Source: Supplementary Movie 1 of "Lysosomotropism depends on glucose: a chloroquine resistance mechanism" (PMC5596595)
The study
The authors treat cultured cells, mainly the 4T1 metastatic breast cancer line, with the lysosome-targeting drug chloroquine (CQ, 25 µM) under different nutrient conditions (full medium, or medium lacking serum, serum and glucose, or serum and amino acids), and ask how the cells respond.

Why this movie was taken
It is one of eight live-cell movies comparing the four nutrient conditions with and without CQ. The legend for the individual movies is not available; from its position as the first, this is probably the untreated control (full-nutrient medium, no CQ), but that is not certain. 4T1 cells in a 24-well dish were imaged in an Incucyte Zoom at 37 °C and 5% CO2. The images are greyscale, with no fluorescent marker; single field. About one frame per hour, with a printed clock from day 0, 0:00 to day 1, 23:00. In this experiment, the treatment period lasted 24 h, then fresh full-nutrient, drug-free medium was added. Scale bar 300 µm.

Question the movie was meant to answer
How do the shape, number and area coverage of the cells change, if at all, during the 24 h condition and the following 24 h?

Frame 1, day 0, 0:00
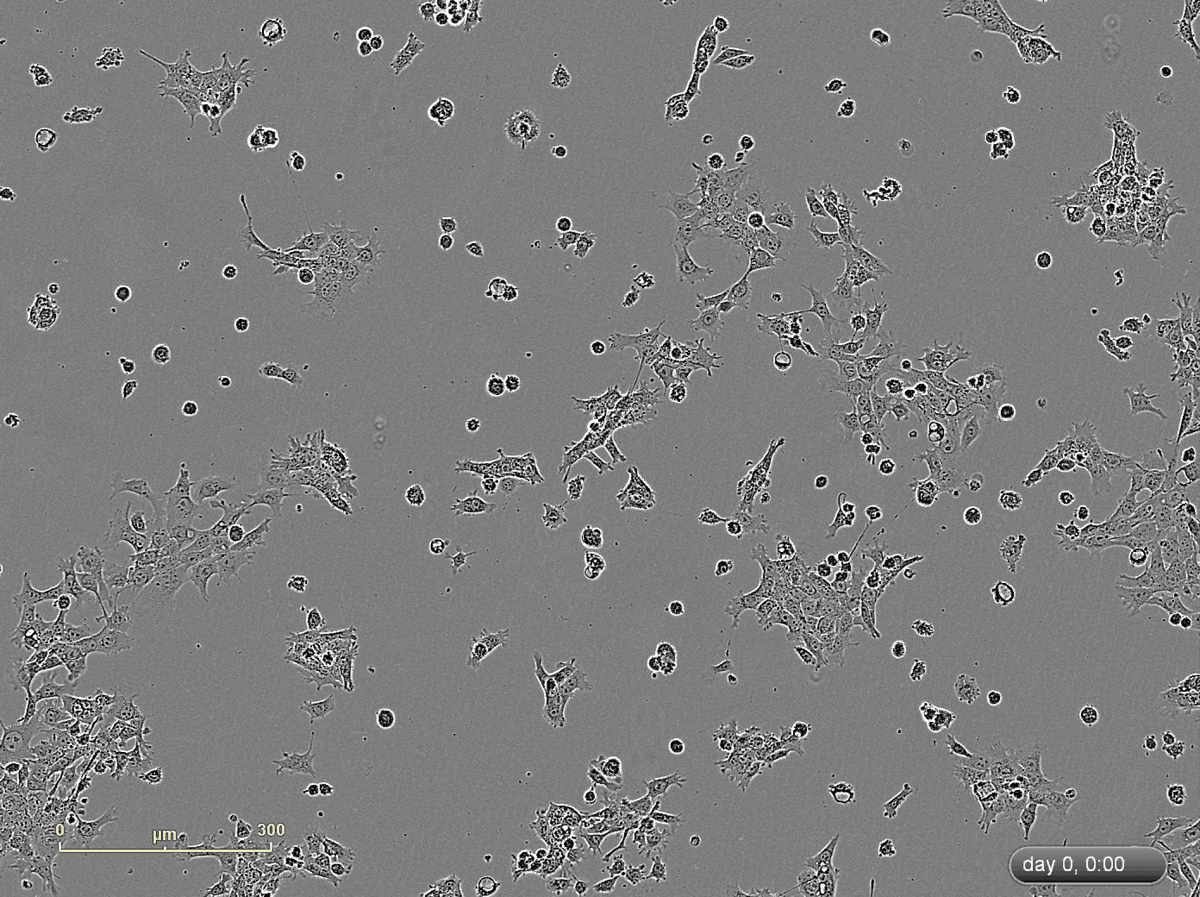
These are 4T1 cells, a mouse mammary carcinoma line whose epithelial-like cells grip the plastic through integrin adhesions, spread by pushing out actin-driven protrusions, and hold to their neighbours in islands that enlarge by division and migration. Growth of this kind draws on glucose, amino acids and serum growth factors. Lysosomes add a second supply, breaking down autophagic and endocytosed cargo into reusable nutrients, and signalling amino-acid status to mTORC1. Chloroquine accumulates in these acidic compartments and impairs degradation, so the study asks how much the cells rely on that route when outside supply changes. This movie is probably the fed, drug-free baseline, but the image alone cannot confirm it.

At the start the culture is sparse, with islands covering roughly a quarter of the surface and plenty of open substrate to grow into. Cells within islands are flat and polygonal with visible nuclei, and those at the margins extend pointed protrusions, so they are well attached. Many others, alone or sitting on islands, are compact and round, with phase contrast outlining their thick edges. Some may be in mitosis, but so many scattered singles are more likely poorly attached or dying; one frame cannot separate these. A few enclose large clear vacuoles, and thin tethers link some separated cells.

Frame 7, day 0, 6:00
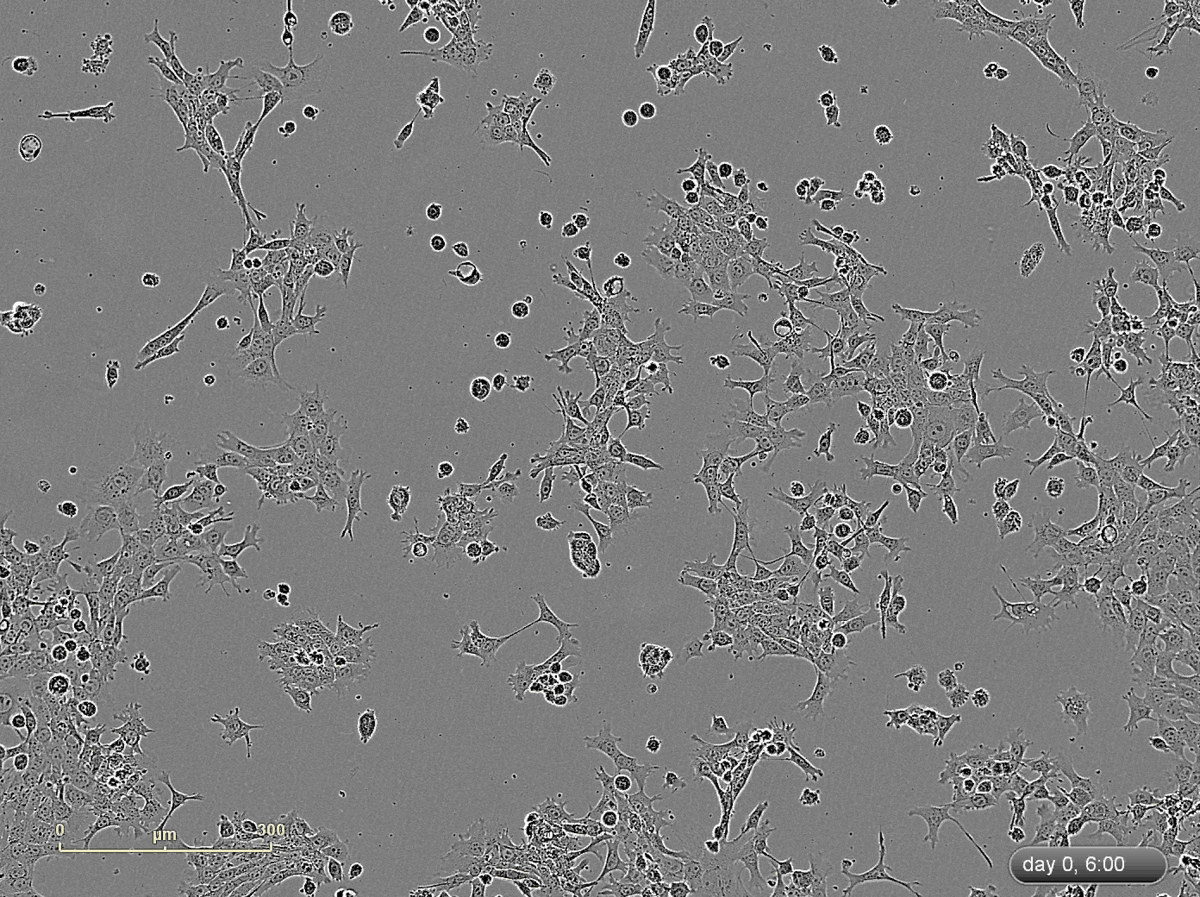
The islands are expanding, and through hour 6 they join into a loose network as marginal cells push out protrusions, pull themselves onto free plastic and stay linked to the cells behind. In the upper left, elongated cells stream out of one island and by 6:00 link it to the next, crossing more than 100 µm within a few hours. The central islands also meet, and adherent cells now cover over a third of the surface. This probably reflects actin-driven migration and spreading with integrin adhesion turnover, more than growth, since six hours is short for a full 4T1 cell cycle. Some division may contribute: round cells appear within islands at different times, as mitosis would produce, but hourly frames do not resolve it.

Many isolated round cells shift position without flattening, which supports weak attachment or poor viability. The adherent population shows no general retraction, as expected for fed, drug-free cells, though stressed cells can also stay motile this early.

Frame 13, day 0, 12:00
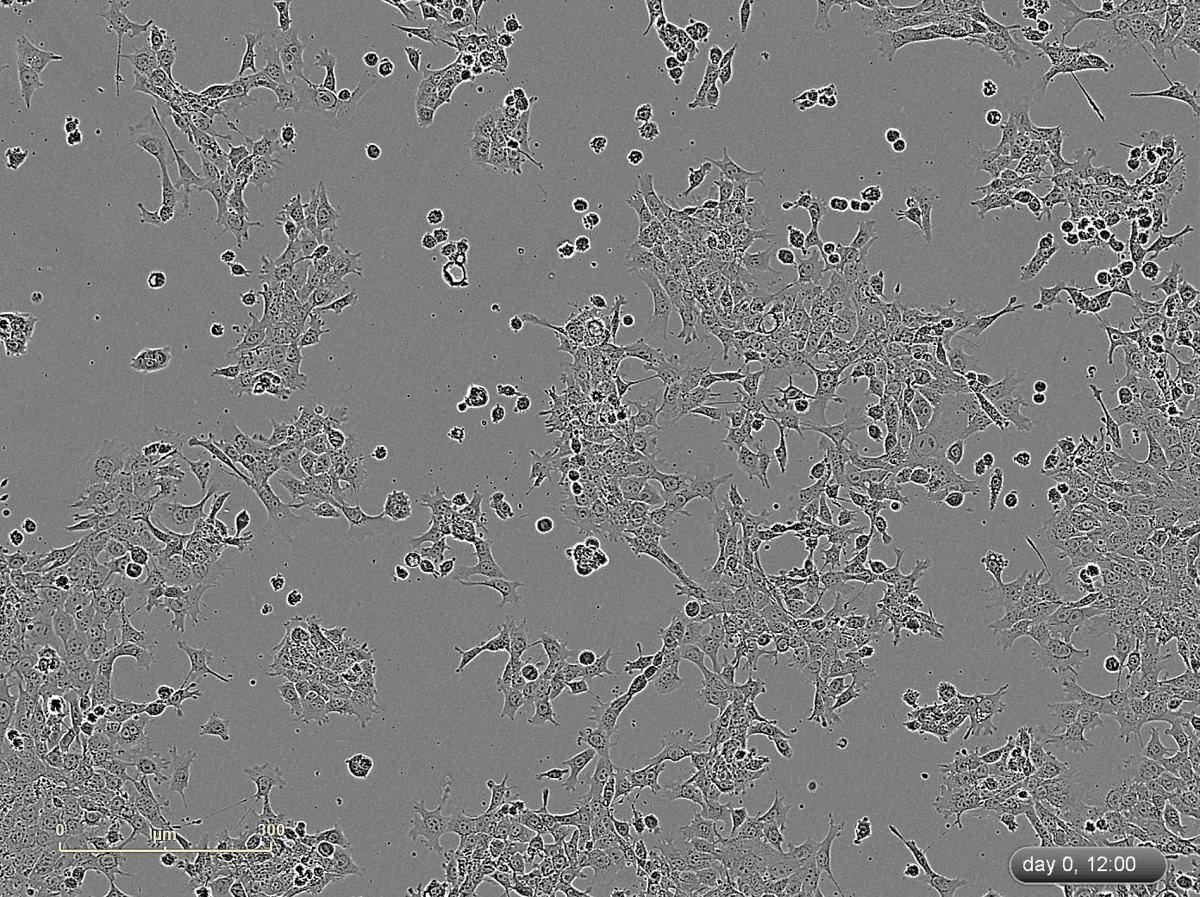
The 4T1 cells are knitting their islands into a continuous sheet, with adherent cells now covering nearly half the surface. The central islands have largely merged, and elongated cells reach from them toward the right-hand population, though a gap remains. Local packing is tighter at the right margin and in the lower left, so division probably now adds to migration and spreading, although hourly frames do not follow individual cells through mitosis. Contacts are still remade: the upper-left link at 6:00 parted within an hour, so it was transient, and the small isolated island below barely grew.

The round cells are a mixed population. Below the centre, a rounded clump gave way to flat cells by 7:00–8:00, suggesting that some were dividing or still able to spread, so the earlier emphasis on poor viability was too broad. Within the central network, a large round cell broke into a blebbed cluster by 7:00, probably apoptosis. Neighbouring cells stayed spread, so this loss is local and still fits a fed baseline.

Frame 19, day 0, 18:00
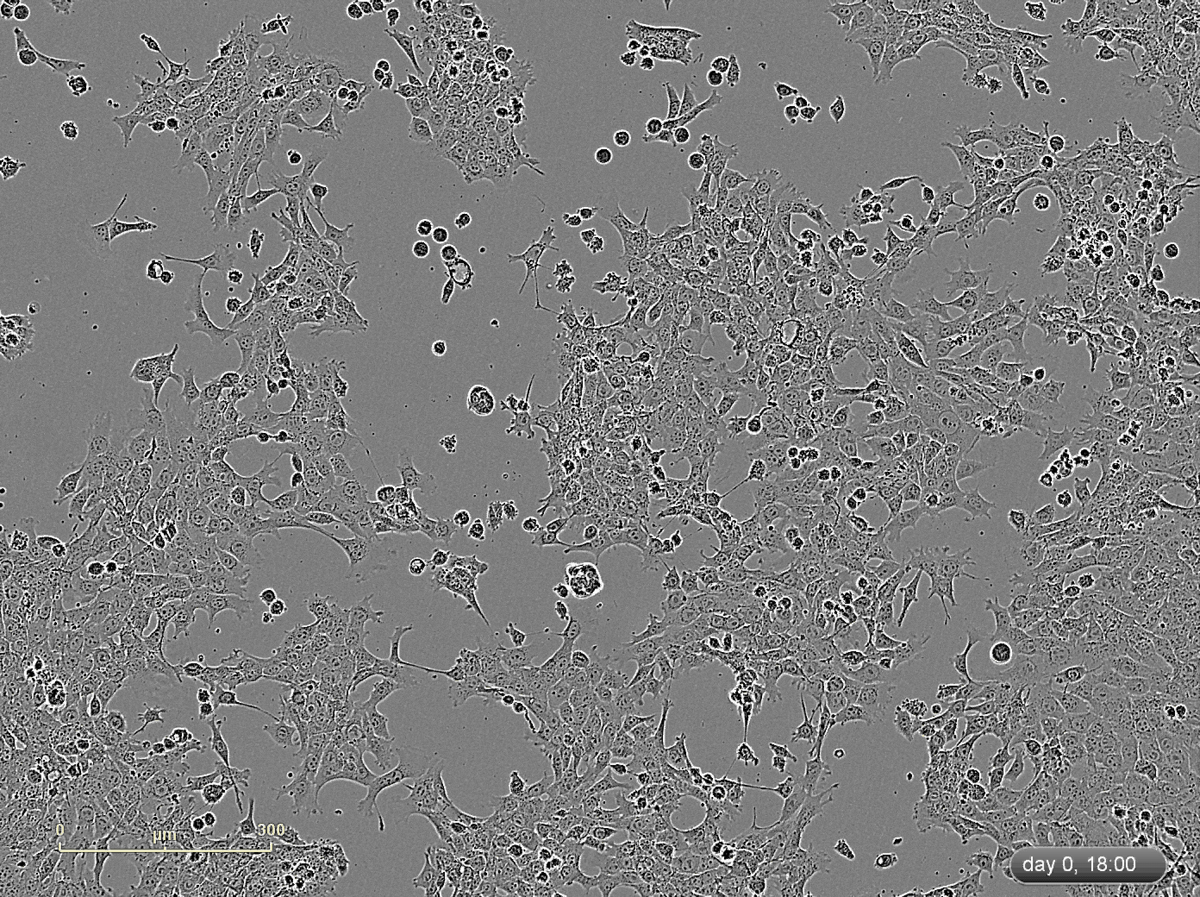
The 4T1 cells are still turning separate islands into sheets, with adherent cover now roughly 60%, more than double the start. Because the sheet interiors remain packed rather than thinning as their margins advance, division probably supplies much of the gain. Eighteen hours is about long enough for a 4T1 cycle in rich medium, though individual mitoses remain unresolved.

The upper-left chain has joined the lower-left sheet by 14:00. The small island that had barely grown spreads and elongates from about 16:00, then links with cells on both sides. Broad protrusions carry the central sheet's right front across most of its gap, approaching the right-hand population. Behind this front, gaps with smooth, arched edges open and refill within hours, probably because contractile cells pull on their contacts before neighbours crawl in.

Several round clusters persist without flattening, but there is no widespread retraction or vacuolation. This continued expansion favours a fed, drug-free culture, without proving it.

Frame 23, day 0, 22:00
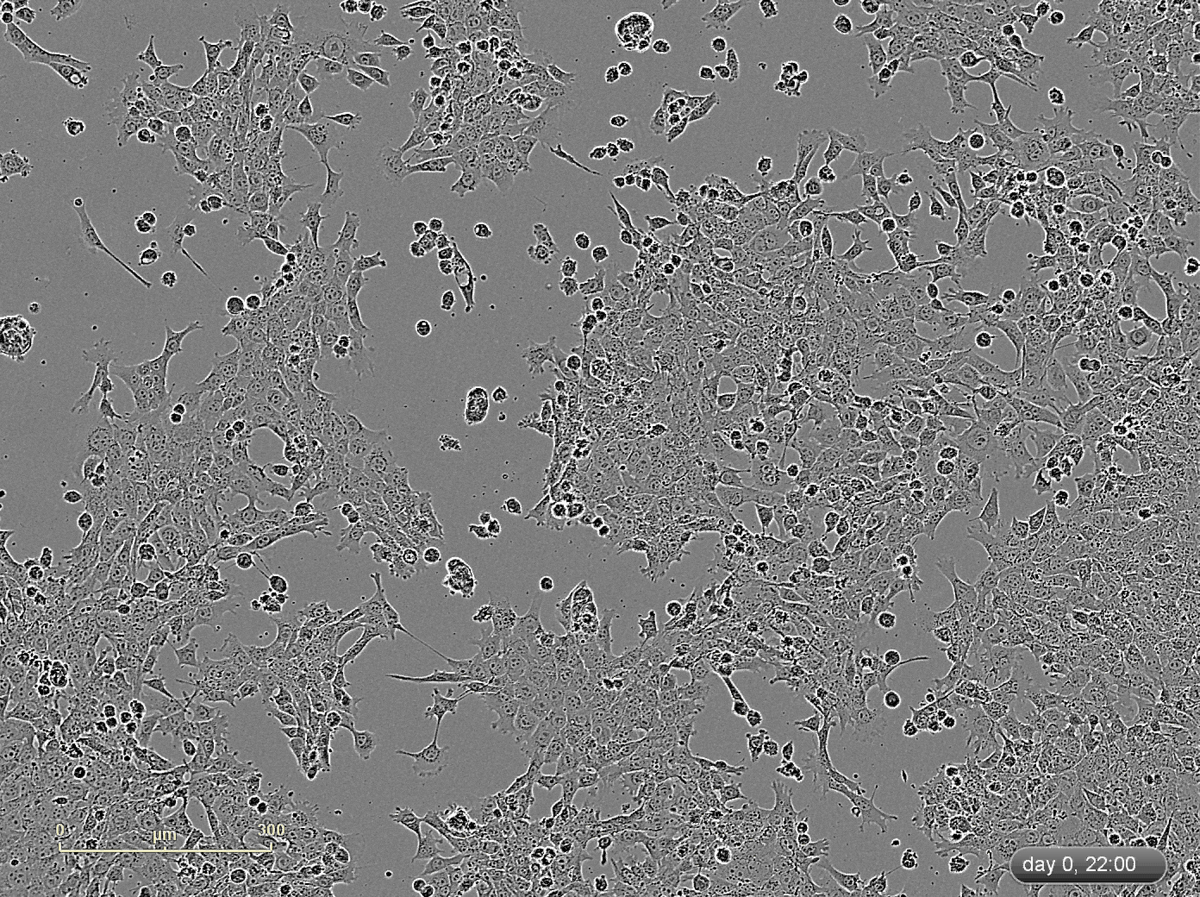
The 4T1 cells are closing the remaining gaps on the right. The central sheet meets the right-hand population by about 20:00–21:00, and the contact broadens by 22:00 while a narrow cleft stays open below. Spread cells with broad lamella-like edges advance from both sides, so active crawling probably closes the gap, with division keeping the packed tissue behind it supplied. Bright round cells scattered through the sheet could include mitoses, but hourly frames cannot separate these from loosely attached or dying cells.

Joining is not uniform. The lower-left and lower-central sheets pull apart to thin processes, and the central sheet's left margin barely advances. Two small flat groups, above and below the central gap, appear to round into compact balls by 21:00–22:00, probably because contractility overcomes weak adhesion, though death is possible.

Cover is now roughly two-thirds. Near the end of the 24 h condition, net expansion without general retraction still fits a fed baseline.

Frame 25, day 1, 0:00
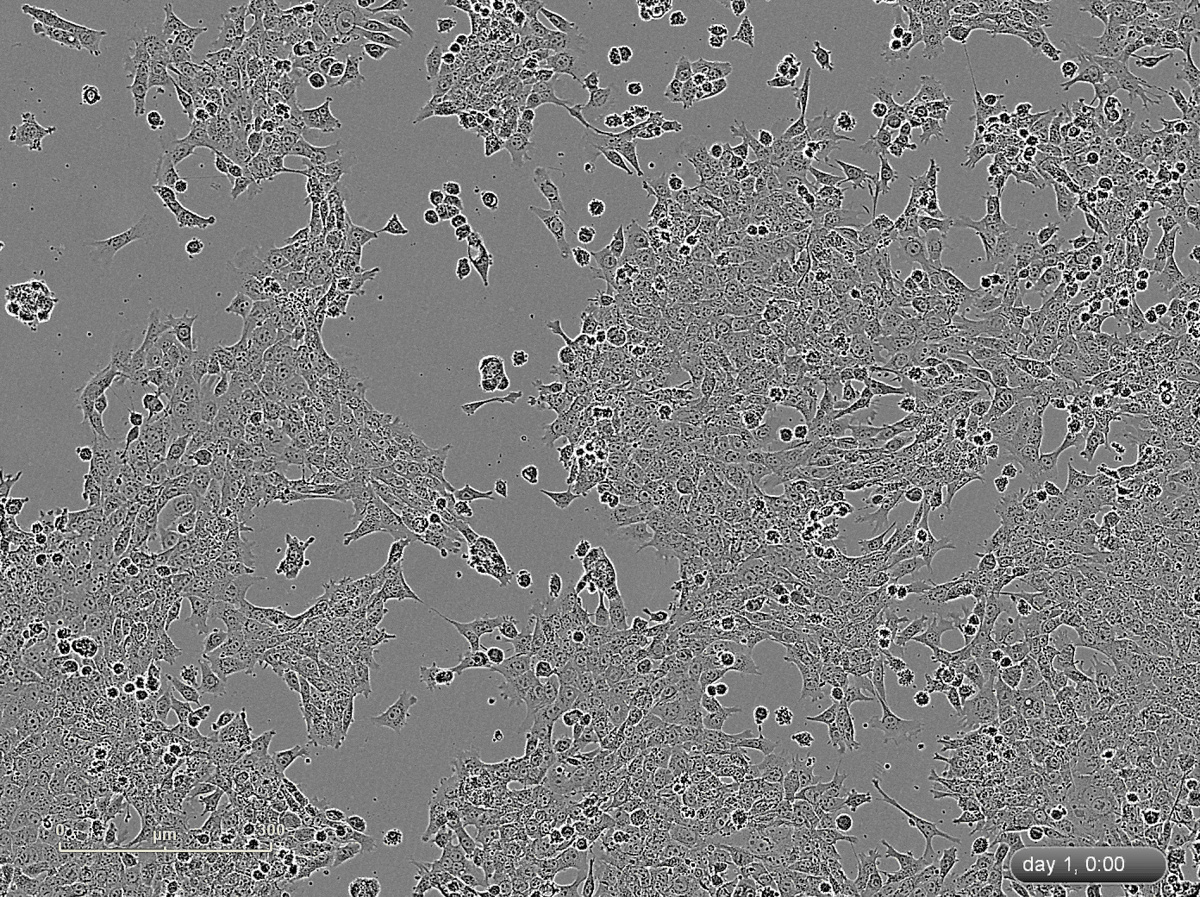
The 4T1 cells are filling holes and cracks in an increasingly continuous sheet, now roughly 70% cover. Openings inside the left and central sheets close within two hours, probably as bordering cells crawl in. The cleft between the central and right-hand sheets widens at 23:00, then narrows as spread and elongated cells bridge its lower part, showing contractile opening and migration in balance. Strands near the upper right part again.

The left sheet's tip reaches the compact group below the central gap, which has elongated since 22:00. This makes death less likely for that group and supports reversible contraction; the upper ball stays compact.

At 24 h, isolated balls and sheets jump together by tens of micrometres, a field shift that should not be read as migration; it fits plate handling for the medium change. Most cells remain attached and spread, with no obvious immediate response. If the culture was already fed, little change is expected.

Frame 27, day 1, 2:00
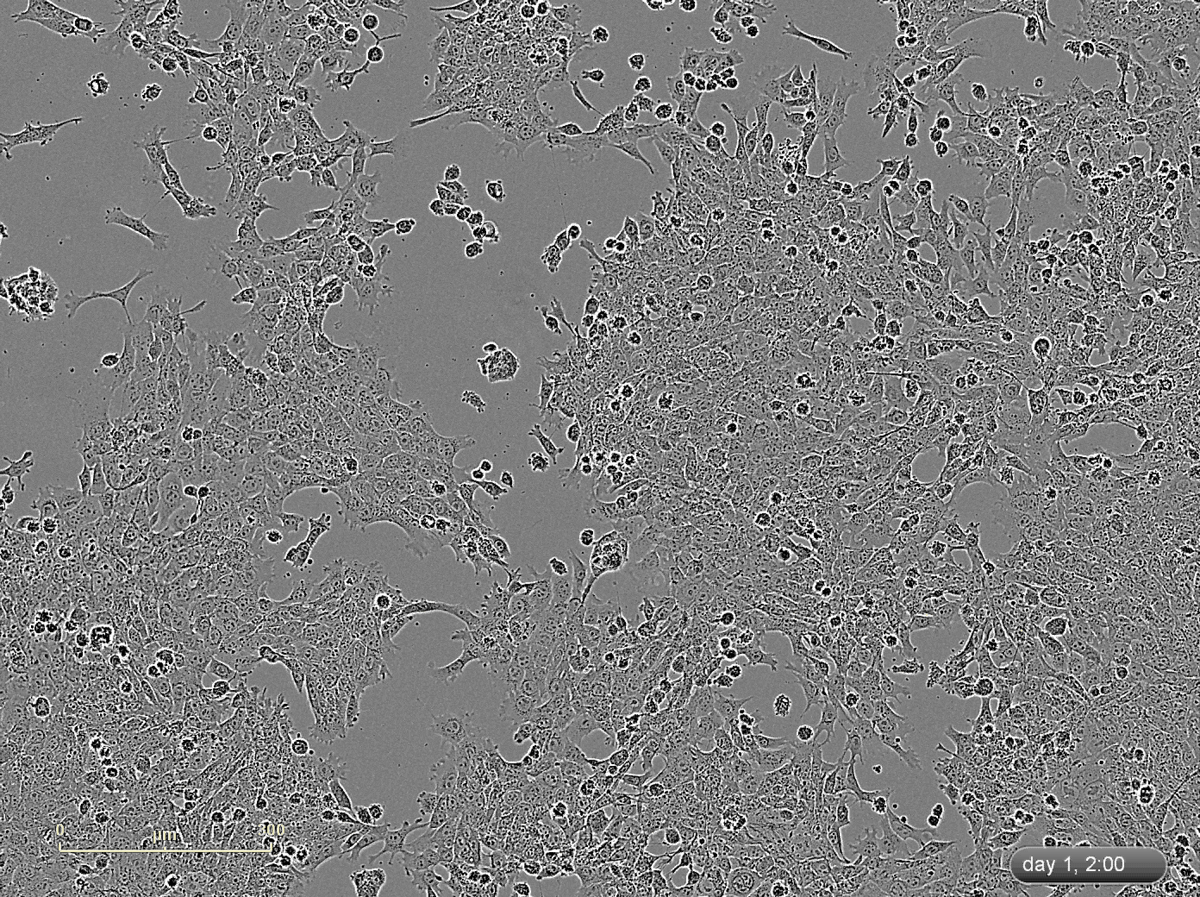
The 4T1 cells close gaps faster in the two hours after the scheduled medium change: cover rises about three percentage points per hour, against one to two in the preceding hours, and reaches roughly 76%. The rise comes mostly from less withdrawal, since cells give up about a third less ground each hour while they take new ground at much the same rate. In the upper right, spread and spindle-shaped cells fill much of the opening between the central and right-hand populations. The left sheet narrows its large internal hole, and a tapered bridge links it more firmly to the lower-central sheet, replacing thin processes. At the bottom, these sheets now touch through marginal protrusions. Such change within two hours points to crawling and spreading more than division.

Contraction still competes with this: smooth-edged oval openings persist or reshape in the right-hand sheet, probably where cells under tension pull on their contacts. The ball above the central gap stays compact, and the elongated cell beside it no longer lies spread there, so it may have rounded or joined the cluster.

Fresh serum and nutrients might steady attachment even in fed cells. Gains this fast also occurred on day 0, however, so the change is modest and does not show that the culture had been deprived.

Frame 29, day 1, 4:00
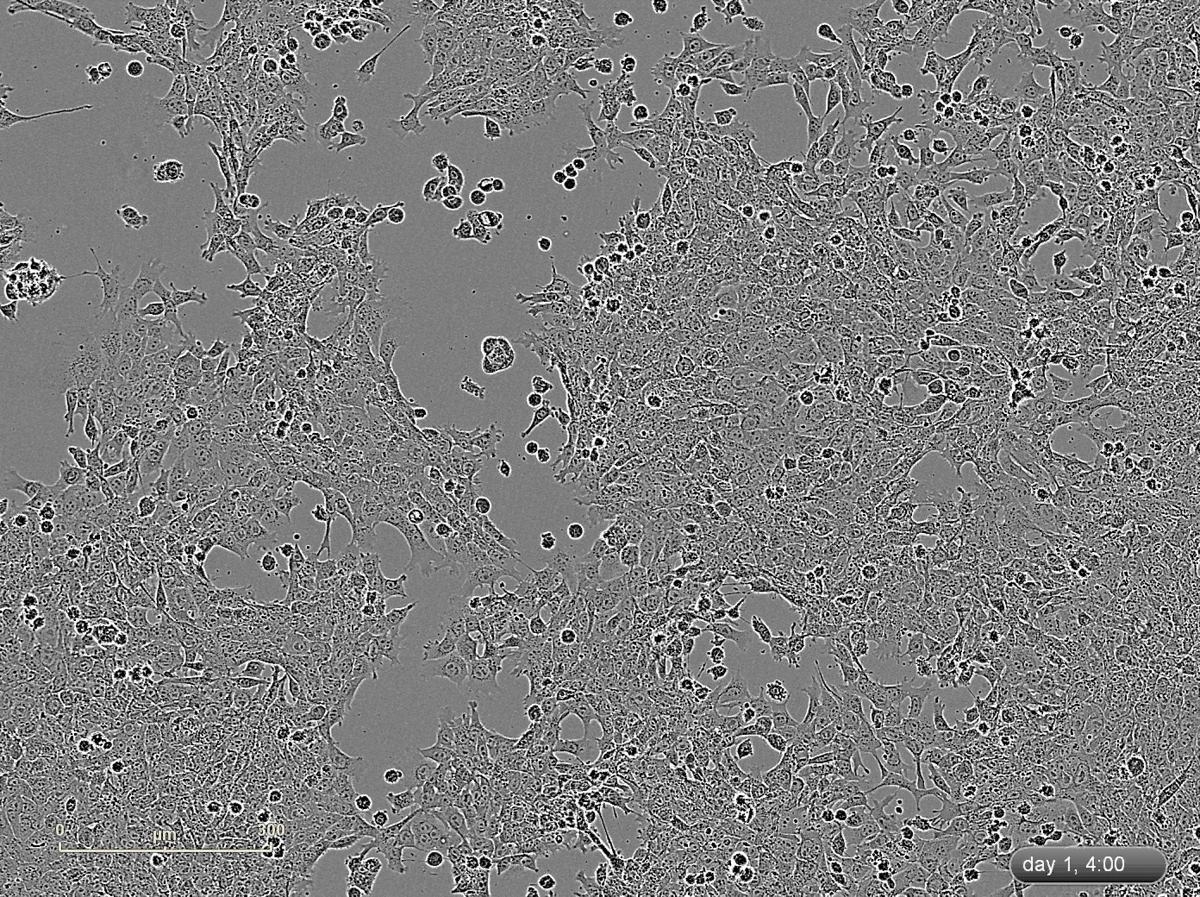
The 4T1 sheet keeps gaining ground while it exchanges contacts, with cover now about 80%. The earlier note called the tapered bridge from the left sheet a firmer link, but it was transient: it has gone by 3:00, leaving a gap open to the space below. By 4:00 the upper lobe of the left sheet has joined the lower-central cells instead, and it has also met its own lower lobe, shrinking the internal hole. The strand from the top island parts too, probably because contractile tension exceeded the hold of a few adhesions.

On the right, thin, broad cells fill one large oval opening while the hole beside it enlarges, and spread cells fill part of the lower cleft.

A lone elongated cell at the upper left is replaced at 3:00 by two adjacent small round bodies, probably daughters of a division, though both remain compact at 4:00 and death is possible. The faster net gain seen just after the medium change eases by 4:00, with no other culture-wide change.

